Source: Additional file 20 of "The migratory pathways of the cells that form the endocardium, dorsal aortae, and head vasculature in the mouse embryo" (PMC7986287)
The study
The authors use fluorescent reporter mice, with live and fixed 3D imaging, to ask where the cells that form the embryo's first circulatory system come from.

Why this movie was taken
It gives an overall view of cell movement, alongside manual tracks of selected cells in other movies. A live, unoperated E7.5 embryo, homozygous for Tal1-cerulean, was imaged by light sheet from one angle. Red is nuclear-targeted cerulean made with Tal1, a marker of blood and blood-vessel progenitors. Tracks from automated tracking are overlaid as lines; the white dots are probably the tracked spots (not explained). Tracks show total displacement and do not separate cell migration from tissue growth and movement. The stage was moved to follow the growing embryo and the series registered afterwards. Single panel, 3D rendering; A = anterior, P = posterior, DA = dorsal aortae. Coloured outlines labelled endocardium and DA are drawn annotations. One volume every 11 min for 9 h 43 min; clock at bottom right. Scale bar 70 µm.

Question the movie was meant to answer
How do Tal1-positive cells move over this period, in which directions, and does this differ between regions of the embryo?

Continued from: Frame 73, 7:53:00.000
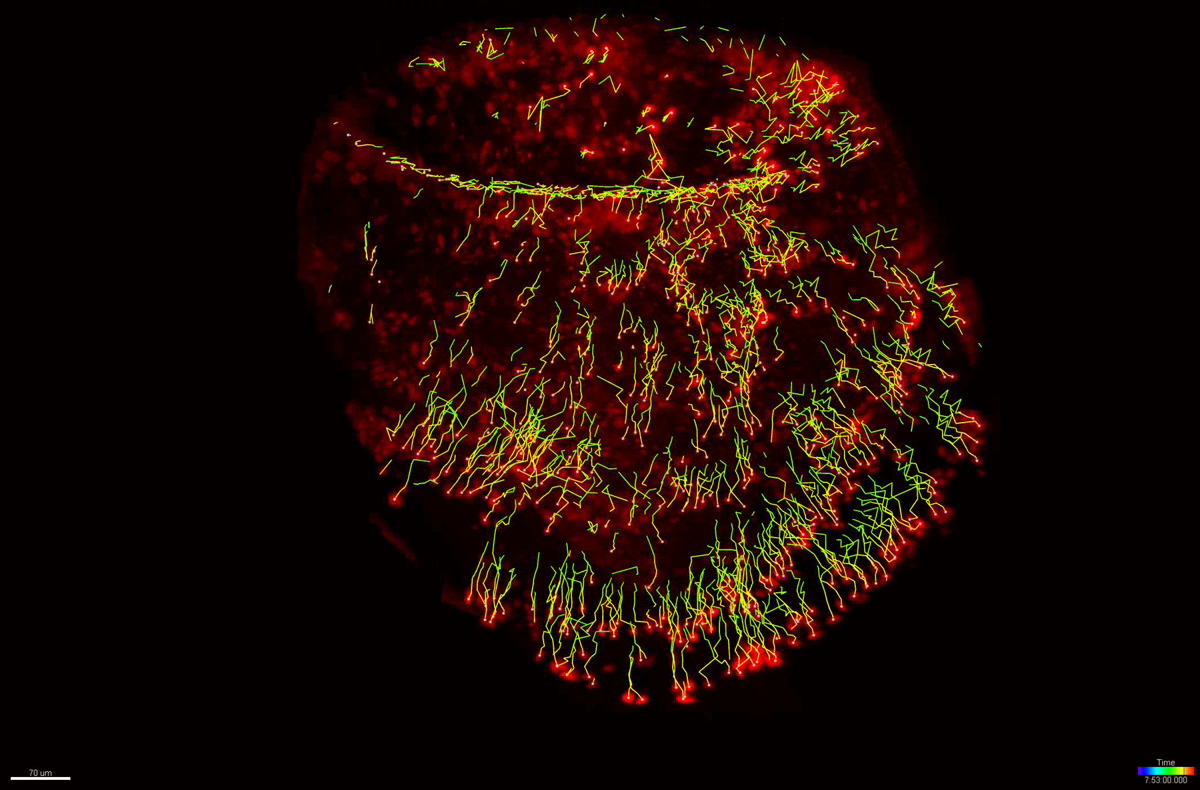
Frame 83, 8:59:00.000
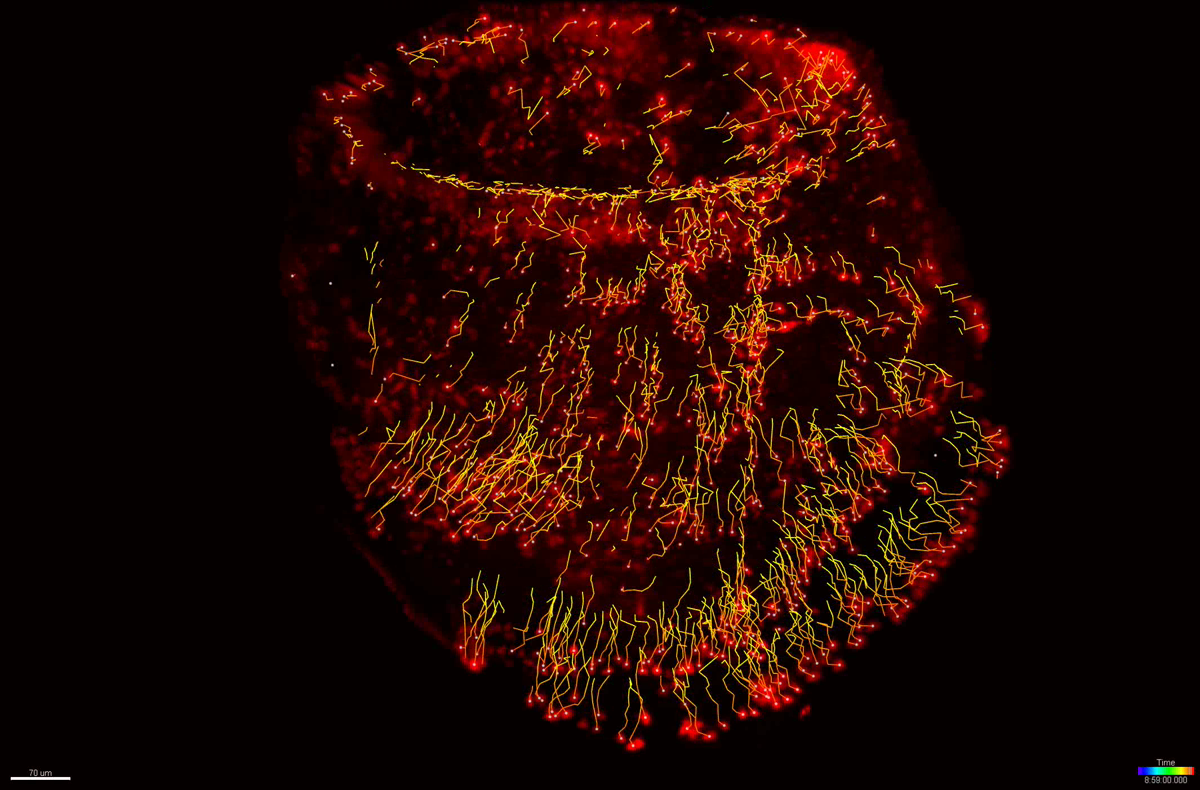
The Tal1-positive population keeps elongating distally and resolving into separate bands. The distal rim advances steadily, about 50 µm in 66 minutes, while the lower edge of the inner arc gains roughly 15–30 µm. The gap therefore still widens between them, and on the posterior side two bands run side by side. Neighbours keep their order and their paths stay nearly parallel, as expected if stretching tissue carries them. Angioblasts may also be aligning into vascular tracts, possibly the future aortae, but no lumen or continuous wall is visible.

Direction still depends on position: the dense anterior group moves anteriorly and distally, and posterior-edge nuclei move outward and distally by about 35–40 µm.

Proximal to a nucleus-poor patch on the posterior side, nuclei now line up in a clearer row. This could be early plexus formation, though overlapping layers could mimic it. The faint strip lengthens toward the rim across the anterior indentation, strengthening the case for Tal1-poor tissue there.

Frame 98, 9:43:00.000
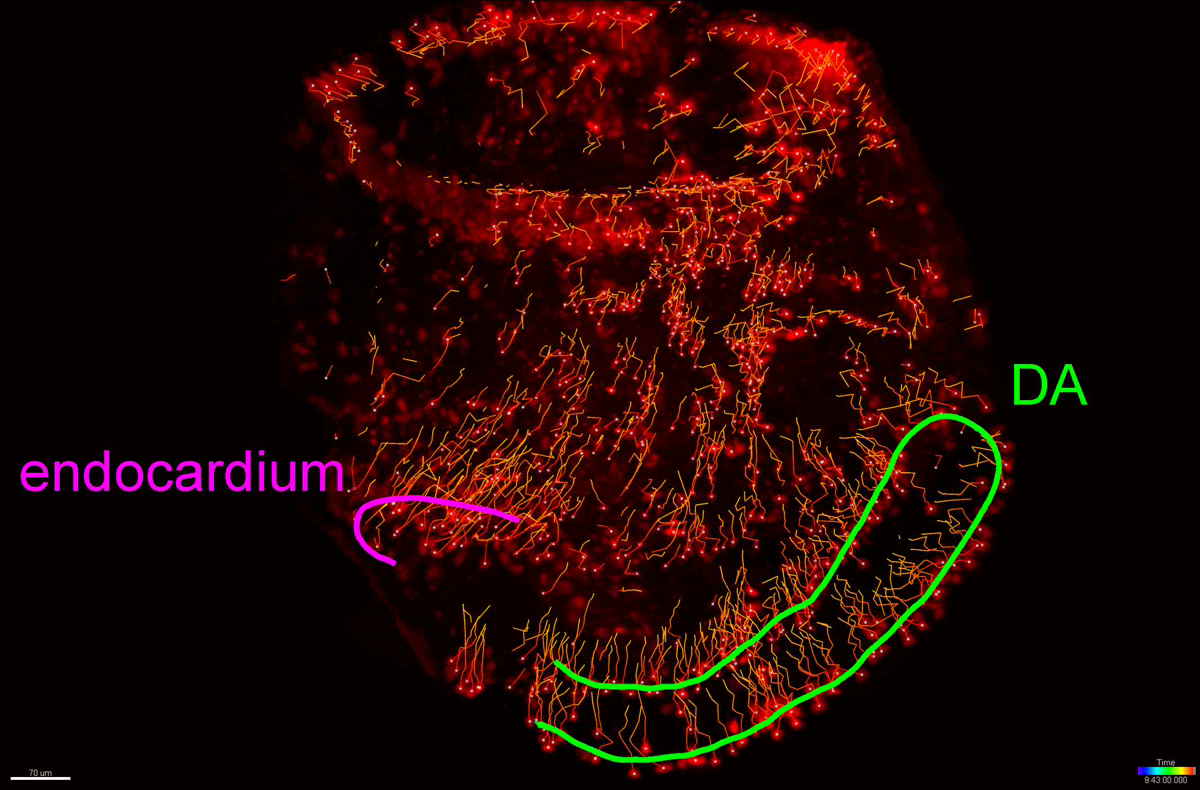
The Tal1-positive population ends as two regional groups with different paths, which the authors' outlines now name. The anterior group keeps moving anteriorly and distally, by roughly 20 µm in 44 minutes. The endocardium mark lies at its leading edge, so these are probably endocardial progenitors. The distal nuclei run nearly straight distally, gaining about 30 µm at a steady pace. Posterior-margin nuclei move more slowly, about 10–25 µm outward and distally, without the abrupt shared steps seen earlier.

The aortic outline follows two rows of nuclei flanking the posterior nucleus-poor strip, probably the paired aortae forming. In the authors' rotating view, apparently of the same embryo, two arms of nuclei likewise lie on either side of a nucleus-poor midline. Distally both rows lie within what I called one rim, so the wider central gap above it is not the space between the aortae. Neither row shows a lumen.

Direction therefore differs by region, while proximal tracks remain short and disordered. Ordered, parallel paths favour carriage by growing tissue, but active angioblast migration cannot be excluded.

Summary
Tal1-positive progenitors of the first vessels travel far from where they start while gastrulating mesoderm grows and reshapes around them. At 0:00 they span the proximal, probably yolk sac, region and end distally as separate nuclei. By 2:56 neighbours travel in order along fanning paths toward the distal and posterior sides. The distal border advances roughly 25 µm/h at first, then about 45 µm/h for the rest of the movie, some 370 µm in all. Posterior cells move outward by about 165 µm up to 5:08, pause until 6:36, then gain a further 65 µm or so by 8:59. The abrupt proximal loss at 5:08 is probably repositioning of the imaged volume.

From 6:36 to 8:59 the population becomes patchy, then separates into an inner arc and a distal rim. By 9:43 an anterior group lies at the authors' endocardium mark, and two rows of nuclei follow the aortic outline. No lumen is visible. Growing tissue probably carries much of this movement, with migration possibly superimposed.

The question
The movie answers this partly. Tal1-positive cells move mostly outward in ordered streams, and direction differs by region. Distal cells run distally, slanting posteriorly until about 5:08. Posterior cells move outward, at first without going distally and later distally as well. The anterior group moves distally and, later, anteriorly; proximal tracks stay short and jagged. At tissue scale, a smooth stretch of the whole population plus an early slow rotation reproduces most of the differences between regions. Frames 2:56 and 5:08 show the fan, and 7:53 and 9:43 show the separate groups.

It does not show how much is active migration. Stage moves, registration and rotation affect apparent speed and direction: abrupt shared steps come at 4:35, 5:08 and 6:14, and proximal tracking is unreliable. Later frames display only recent track segments, so final endocardial and aortic cells cannot be traced to their starting places here. The authors' manual tracks, apparently in the same embryo, run from the yolk sac to the aortae and to the endocardium.

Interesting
1. The inner arc and distal rim draw apart from about 7:53, leaving a nucleus-poor gap. Tal1-poor embryonic tissue between the yolk sac margin and the aortic rows may be stretching, or progenitors may be sorting out of it; the authors' E8 embryo has similar Tal1-poor areas between endocardium and aortae. The gap is clear, its cause uncertain. Photoconverting cells on both sides, with a label for all nuclei, would distinguish sorting from stretching.

2. Posterior advance pauses between 5:08 and 6:36 while distal advance continues, then resumes. Growth may shift for a time toward axial elongation, but the shared posterior jump at 6:14 makes rotation or repositioning of the embryo likelier. My confidence in a biological pause is low. Tracking Tal1-negative mesoderm and anatomical landmarks, then subtracting their motion, would test it.

3. A narrow proximal-to-distal stream of nuclei, seen from 6:36, and a row bordering a posterior nucleus-poor patch, clearer from 8:59, could be early plexus linking yolk sac and embryo. Overlapping layers could look similar, so confidence is low. Optical sections with endothelial membrane and lumen markers would show whether the cells connect.

